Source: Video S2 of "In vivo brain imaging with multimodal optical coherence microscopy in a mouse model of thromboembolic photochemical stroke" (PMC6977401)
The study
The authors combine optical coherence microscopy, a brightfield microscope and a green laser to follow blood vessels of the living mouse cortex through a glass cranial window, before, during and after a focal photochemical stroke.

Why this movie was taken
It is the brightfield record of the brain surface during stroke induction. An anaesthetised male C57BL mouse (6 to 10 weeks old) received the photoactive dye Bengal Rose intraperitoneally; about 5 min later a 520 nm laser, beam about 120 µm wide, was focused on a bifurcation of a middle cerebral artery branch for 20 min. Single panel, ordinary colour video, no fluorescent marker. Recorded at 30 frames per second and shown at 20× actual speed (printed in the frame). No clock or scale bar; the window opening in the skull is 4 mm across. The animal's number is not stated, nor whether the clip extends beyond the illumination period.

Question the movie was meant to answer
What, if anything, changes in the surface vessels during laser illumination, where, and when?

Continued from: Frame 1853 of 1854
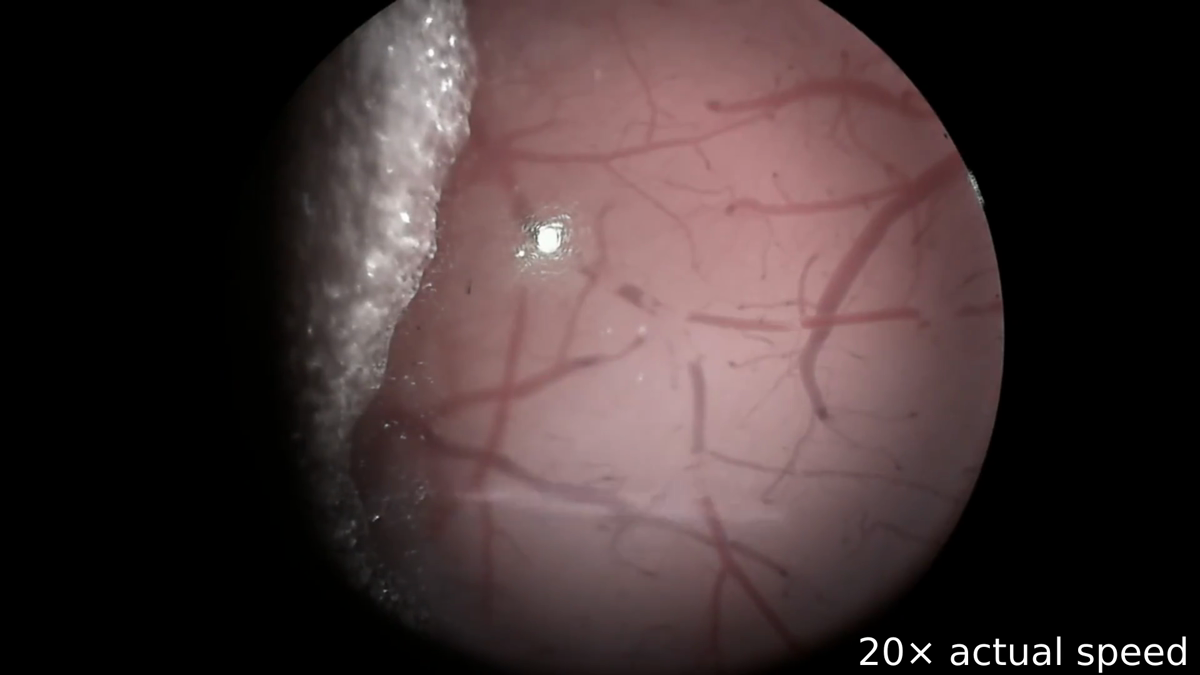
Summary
Pial arteries deliver blood across the cortex, smooth muscle sets their calibre, and collaterals can feed a blocked branch backward. Haemoglobin reveals filled lumens, but not flow. Light-excited Bengal Rose probably injured endothelium at the laser spot, starting a platelet clot hidden by glare.

Vessels looked stable for over 5 min after the laser appeared (within the first three seconds). At about 5.7 min (times from frame number and 20× speed) a gap opened briefly in the lower daughter, far from the beam. By about 7.4 min the irradiated artery had lost its blood column beside the spot, both daughters had narrowed slightly, and the cortex and vein of that territory had turned less oxygenated. From 7 to 15 min these branches emptied and refilled in shifting segments, partly backward.

At about 15.4 min arteries across almost the whole window collapsed within seconds and the cortex blanched. Those above the lesion and along the skull edge recovered over the next half-minute, and by 16.4 min collateral blood had backfilled the injured tree to the lesion. A second collapse, mainly in the upper part of the window, came at about 19.3 min and largely reversed, but the injured tree was fragmented again at 20.6 min. The presumed large veins stayed filled, though the lower one narrowed during the first collapse.

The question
The movie answers this partly. Arteries change clearly, first in the lower daughter (gap present at 517–593) and then at the irradiated fork (absent at frame 465, present by 669). Closure and refilling then alternate downstream (901–1365; for example, 1133 shows a reconnected trunk and upper daughter but a broken lower one). Arteries outside the beam collapse and recover twice (1385–1421 and 1733 to before 1853). Backfilling is seen at 1473–1489. The laser spot is still present at 1853.

The movie does not show the clot itself, prove that flow stopped, or separate constriction from low filling pressure. Without an unirradiated or dye-free control, it cannot prove the distant collapses were caused by the lesion.

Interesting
First, the two collapses, about four minutes apart, differed. The first pallor crossed the whole visible cortex in about 9 s, which seems too fast for spreading depolarisation (2–9 mm/min in other work [PMC5602748]). The second crossed only the upper cortex, from far side to skull edge, in about 20 s, a pace that fits one (moderate confidence). Spreading depolarisations do recur within minutes in rat photothrombosis [PMC7812510]. Cortical DC potential or neuronal calcium imaging, with simultaneous arterial pressure, would decide.

Second, gaps repeatedly moved up the lower daughter, through the fork and out along the upper one at about 1 mm/min, then reopened; other stretches emptied or filled within three seconds. I am confident these segments were not permanently clotted, but only moderately confident that the slow gaps were constriction travelling along the wall. Smooth-muscle calcium imaging with wall-diameter measurement, with and without a vasodilator such as nimodipine, could separate it from pressure-driven emptying.

Third, collateral blood ran backward through the fork to the lesion and darkened, yet the skull-edge branch of the same bifurcation refilled twice from its lesion end. The clot may therefore block one branch and leave the other partly open, though a small hidden vessel could feed it. Doppler OCM of the lesion and labelled platelets would test this.

